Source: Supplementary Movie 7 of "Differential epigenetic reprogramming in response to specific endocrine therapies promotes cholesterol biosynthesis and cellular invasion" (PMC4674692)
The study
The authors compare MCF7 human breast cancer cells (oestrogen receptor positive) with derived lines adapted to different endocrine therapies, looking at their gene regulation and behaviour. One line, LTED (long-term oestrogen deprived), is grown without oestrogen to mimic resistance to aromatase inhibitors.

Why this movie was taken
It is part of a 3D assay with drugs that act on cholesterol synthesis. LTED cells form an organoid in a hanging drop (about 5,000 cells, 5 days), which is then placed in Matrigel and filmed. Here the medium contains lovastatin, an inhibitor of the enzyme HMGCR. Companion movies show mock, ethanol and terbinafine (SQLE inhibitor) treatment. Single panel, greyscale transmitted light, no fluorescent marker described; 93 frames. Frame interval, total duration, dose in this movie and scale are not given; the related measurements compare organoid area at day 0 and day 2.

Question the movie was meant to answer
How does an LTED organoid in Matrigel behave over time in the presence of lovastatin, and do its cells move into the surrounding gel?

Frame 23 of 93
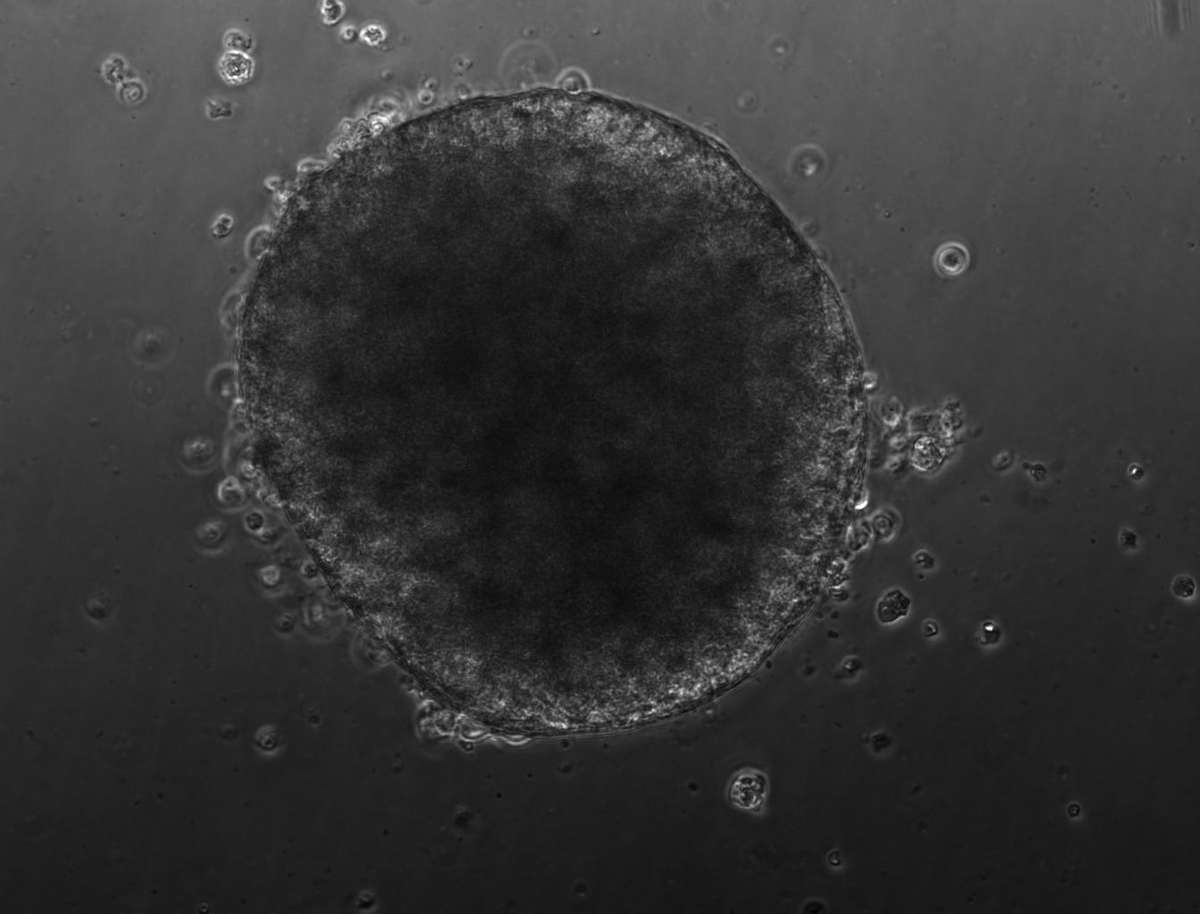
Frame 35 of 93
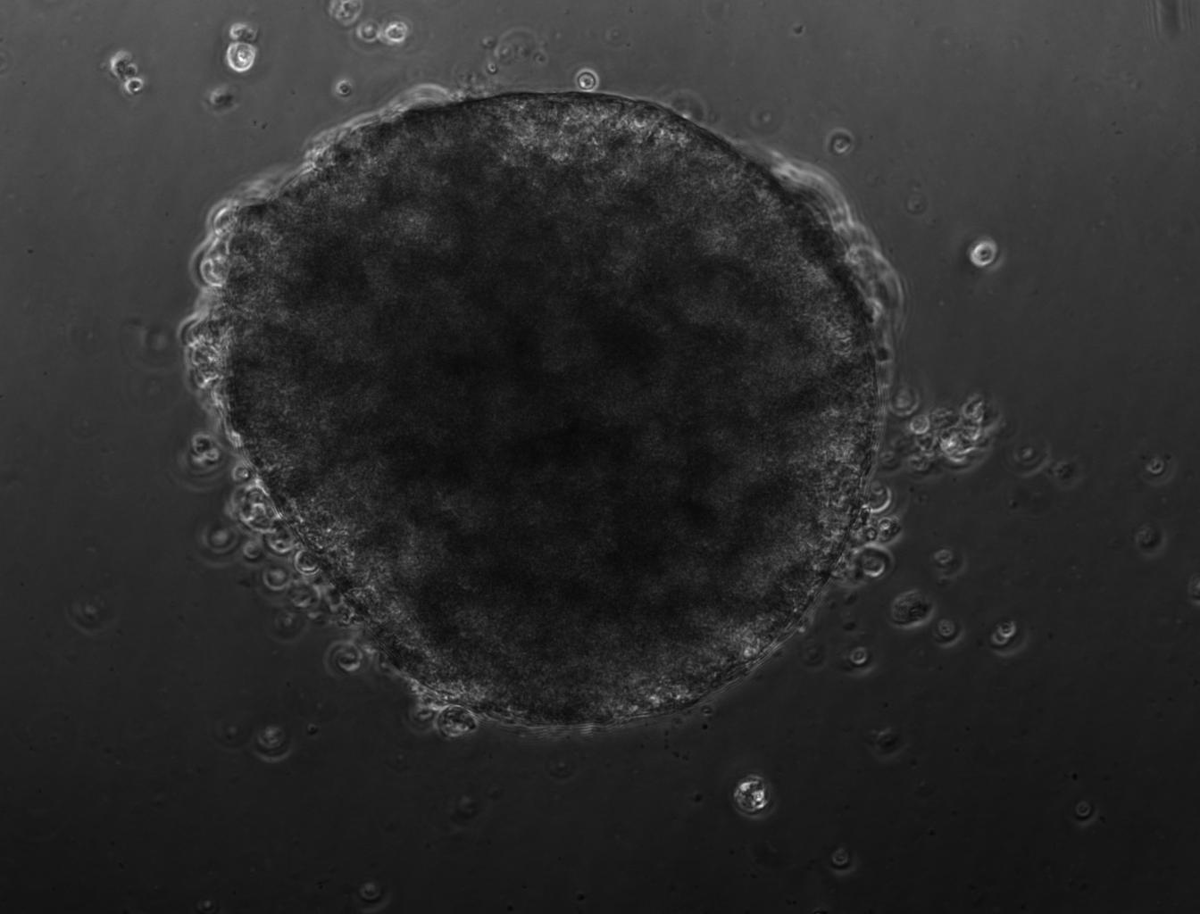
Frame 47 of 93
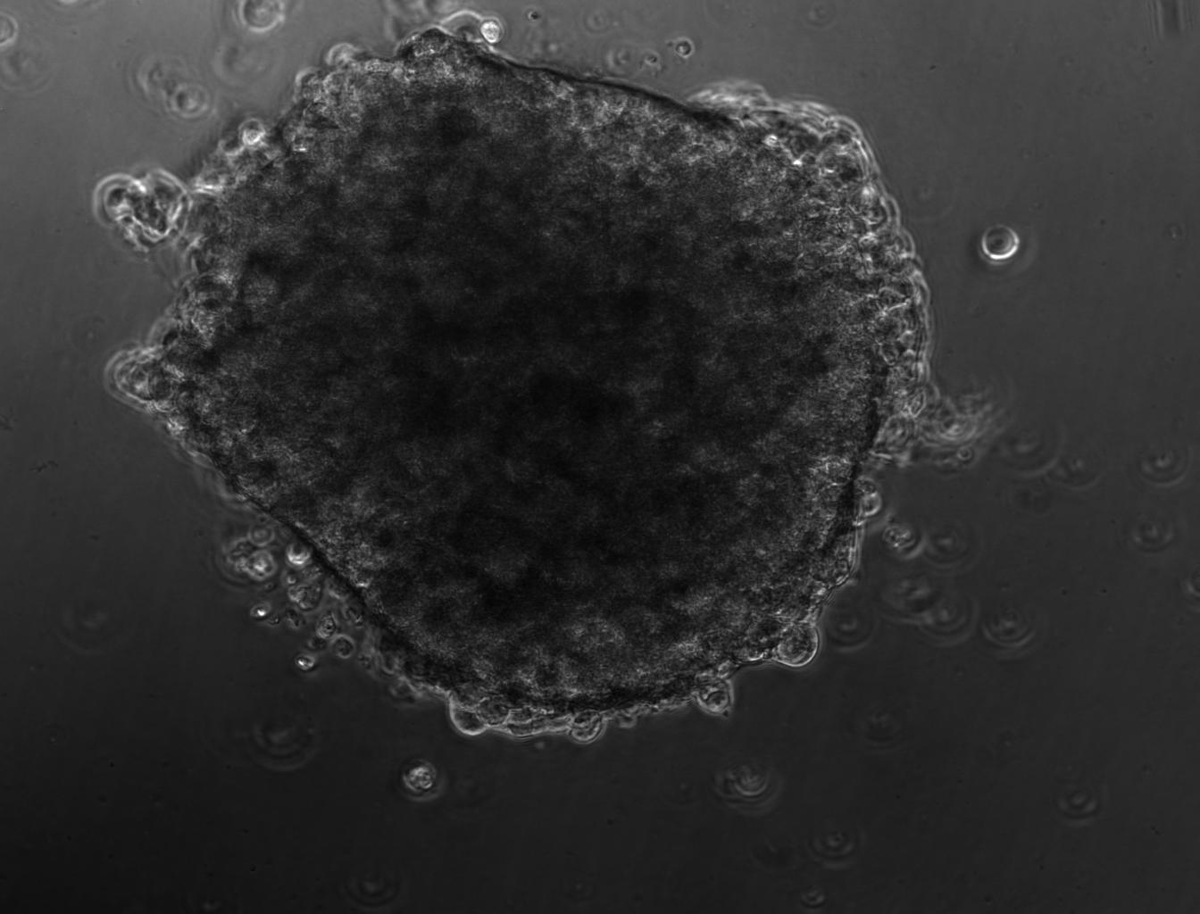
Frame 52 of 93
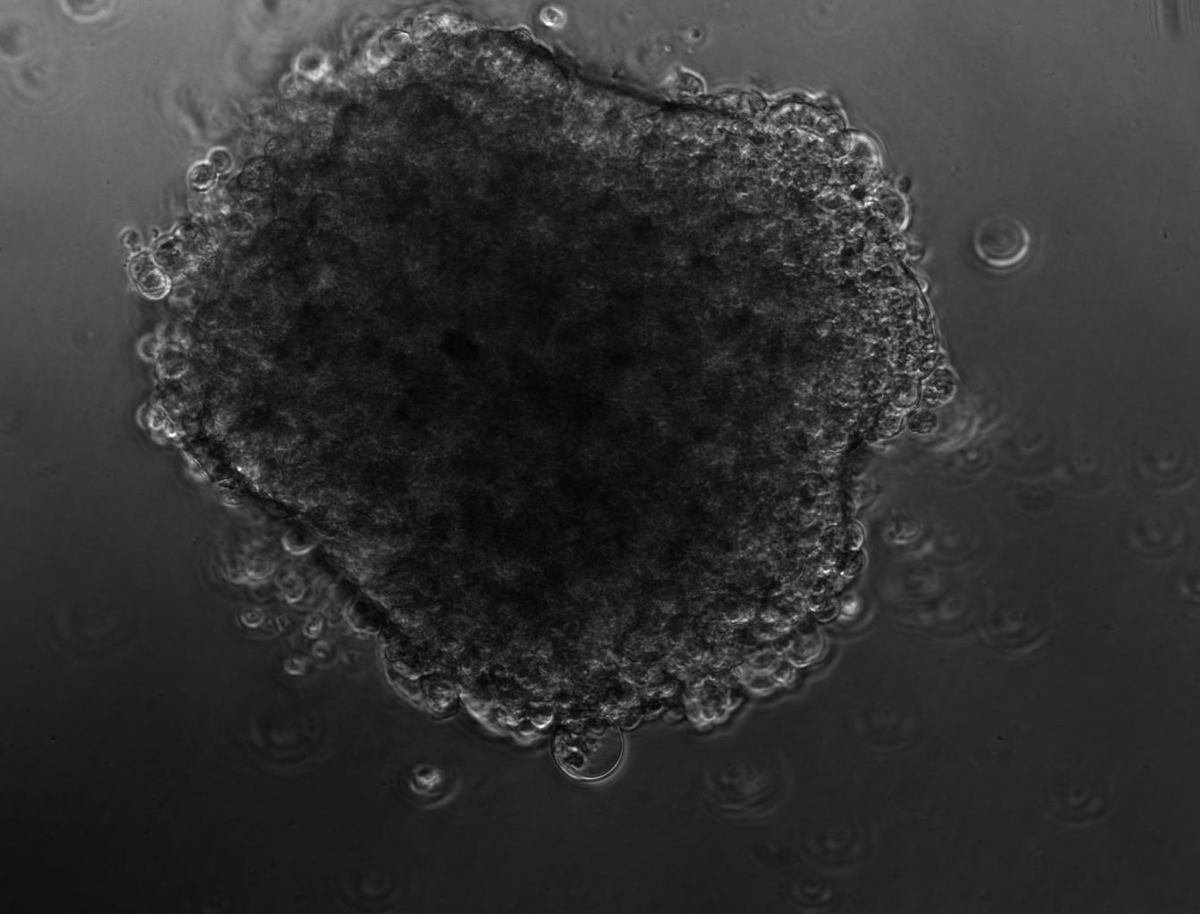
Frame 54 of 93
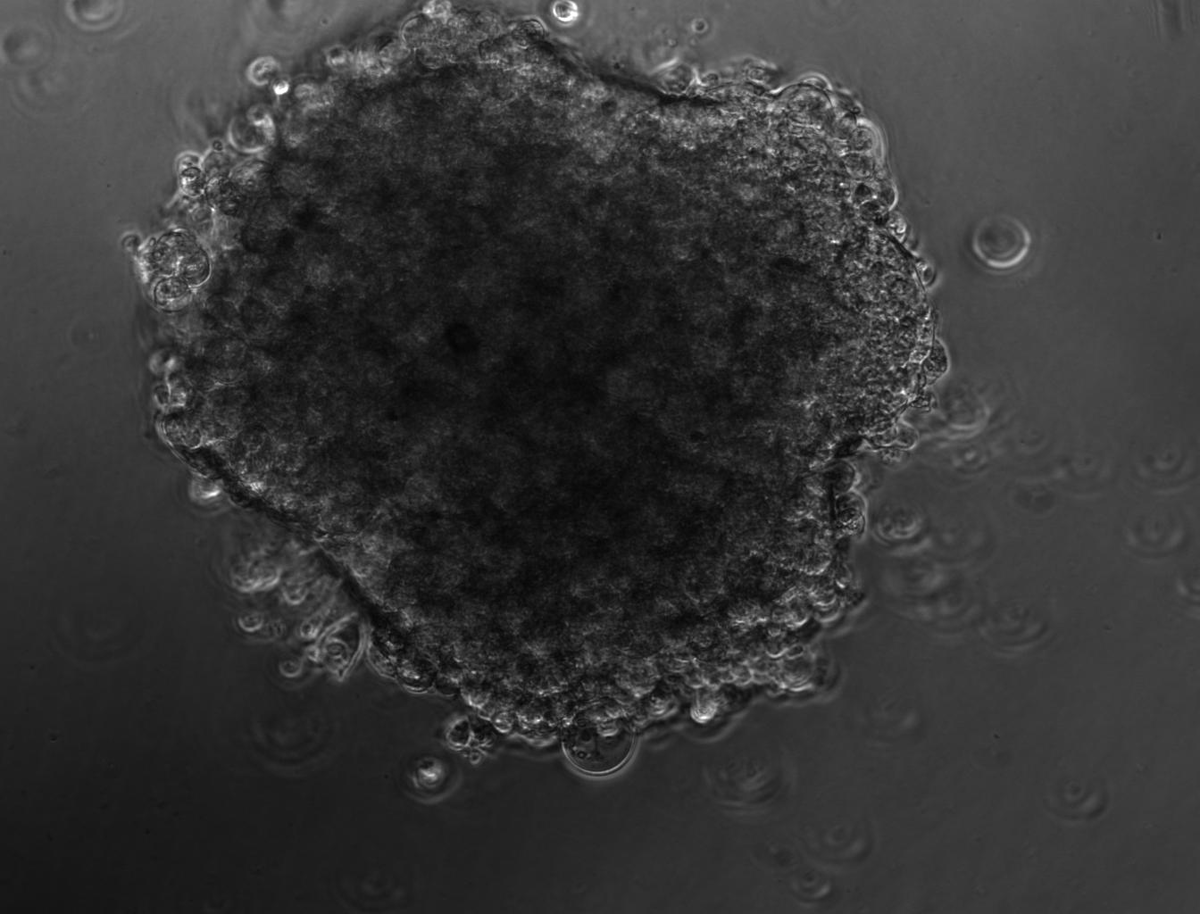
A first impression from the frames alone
Lobes appear outside a persisting smooth boundary, as if cells breach a surface envelope. Seen: the thin dark line marking the smooth early surface does not simply bend outward. Around frames 40-48 it is still traceable on the right flank and lower margin, with rounded lobes already sitting outside it. By about frame 52 it is lost where lobes are dense, but it survives along the lower left and top. Inference: cells may escape through or around a coherent, tensed surface layer, rather than that layer advancing as the leading edge. Rupture of the layer would explain blunt fronts beside intact smooth arcs. Alternative: the line is the optical edge of the thick body, and the lobes lie in another plane, for example spreading along the vessel floor.

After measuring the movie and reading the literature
Cells spread past the rim, probably another depth
Cells leaving this ball of breast cancer cells do appear outside its smooth dark outline, as in three companion movies of the same cell line, and one focus change suggests, without proving, that they lie at a different depth from the outline rather than having burst through it.

Limits first. The claim needs depth information, and the movies have none: no z-stack, no labelled surface layer. It rests on one focus step in one organoid and on appearance in three companion movies.

What is seen. The organoid rounds up behind a thin dark rim. From about frame 29 blurred lobes appear outside the rim on the upper right, and the rim can be traced inside them until about frames 42-48; on the lower left and top it lasts much longer. The first reader's observation is confirmed. A kymograph shows rim and front separating from about frame 25.

Does it mean a breach? At the focus step between frames 42 and 43, both lobe boxes sharpen (0.206 to 0.308; 0.358 to 0.456) while gel debris at the right blurs (0.178 to 0.125). By eye, lobe cells become crisp, including some overlapping the body inside the rim. That favours lobes at a depth different from the gel debris and probably from the rim. Several measurements do not help: the rim darkened without clearly blurring, the lower-left debris was unchanged, the lower lobes had been nearly as sharp at frame 37, the lone-cell window gained contrast, and two other sharpness measures were mixed. No gap, snap or recoil of the rim was seen.

Other movies. Mock, ethanol and untreated LTED show it clearly; terbinafine spreads without a clear double outline; MCF7 has a rim and no lobes. That is 4 of 5 LTED movies and 0 of 1 MCF7, one organoid each. In mock and ethanol, flat fans of sharp cells lie outside a thick, unbroken dark band. The feature is not specific to lovastatin.

Commitment. About 65% for two depths seen in projection: a rounded body whose side wall makes the rim, with cells spreading at another depth. The dish floor is a guess. Breach keeps about 20%, since the arcs do become concave and the rim-versus-lobe focus test was not clean. Four of four landmarks on the right moved outward by 27-57 px, while others moved 2-14 px sideways and one 33 px up, so the gel is probably pushed; stage drift was not removed.

In print. Figs 1c and 6a and the passages read give stills and area ratios, not the rim, lobes or plane. Spheroid wetting, smooth rims under tension and perforated surface membranes are known. What remains is a possible new case of a known kind, and a caution that projected area here may include spreading along an interface.

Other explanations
1. Breach of a coherent, tensed surface layer, about 20%. For: smooth arcs beside lobes, arcs becoming concave, early rounding; the rim did not blur when the lobes sharpened. Against: the rim looks continuous behind the fans in s6 and s7; no gap was seen before cells appear. A breach at an unseen depth is not excluded.

2. Loose peripheral cells that reattach or spread, about 10% as the whole explanation. For: many loose cells at the margin in frames 1-30. Against: similar lobes on cleaner organoids in s5 and s6. A partial contribution is likely.

3. Focus or illumination artefact making the lobes, about 5%. Against: lobes grow from about frame 29, before the 42-43 step, and are seen in 3 other movies. Focus does change how sharp and dark features look.

4. Lovastatin-specific effect: not supported, since mock, ethanol and untreated LTED show it (one organoid each).

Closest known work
Nearest opened: PMC11908352 (passages). Breast MCF10.DCIS spheroids undergo active wetting from a 3D aggregate to a 2D spreading layer on a rigid substrate. Same: rounded body to spreading sheet. Differs: deliberate adhesive substrate, other line. What is left as new is only the apparent occurrence of the same picture in a Matrigel-drop invasion assay with LTED cells, and that is not proven.

PMC11078555 (passages): smooth outlines reflect a collective actin rim and tissue surface tension; collagen, MCF-10A and MDA lines, stained.

PMC9498339 (passages): spheroids in a basement membrane perforate it; closest to the breach reading, but with a deliberately assembled, stained membrane and narrow columns in collagen.

PMC13768457 (passages): z-stack time-lapse of MDA-MB-231 spheroids with gel landmarks pulled inward; here the four right-side landmarks moved outward.

PMC8278480 (not opened, abstract only): MCF-7 and MDA-MB-231 spheroids adhere to the slide bottom within about 1.5 h.

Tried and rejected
Rim-width fit on the lower-left arc failed from about frame 36 and was not used; on the top arc it showed no clear blur. Fine/mid ratio and fine-scale contrast were mixed and are reported, not discarded. Phase correlation of debris windows was noisy, so template tracking was used. Area segmentation includes halo and debris, fails in a dark corner of s5 and is clipped at the top; the printed time series did not return, so only the panel titles are quoted. Lovastatin specificity was not supported by the controls. Two searches for a paper naming this assay pitfall found none; weak evidence.

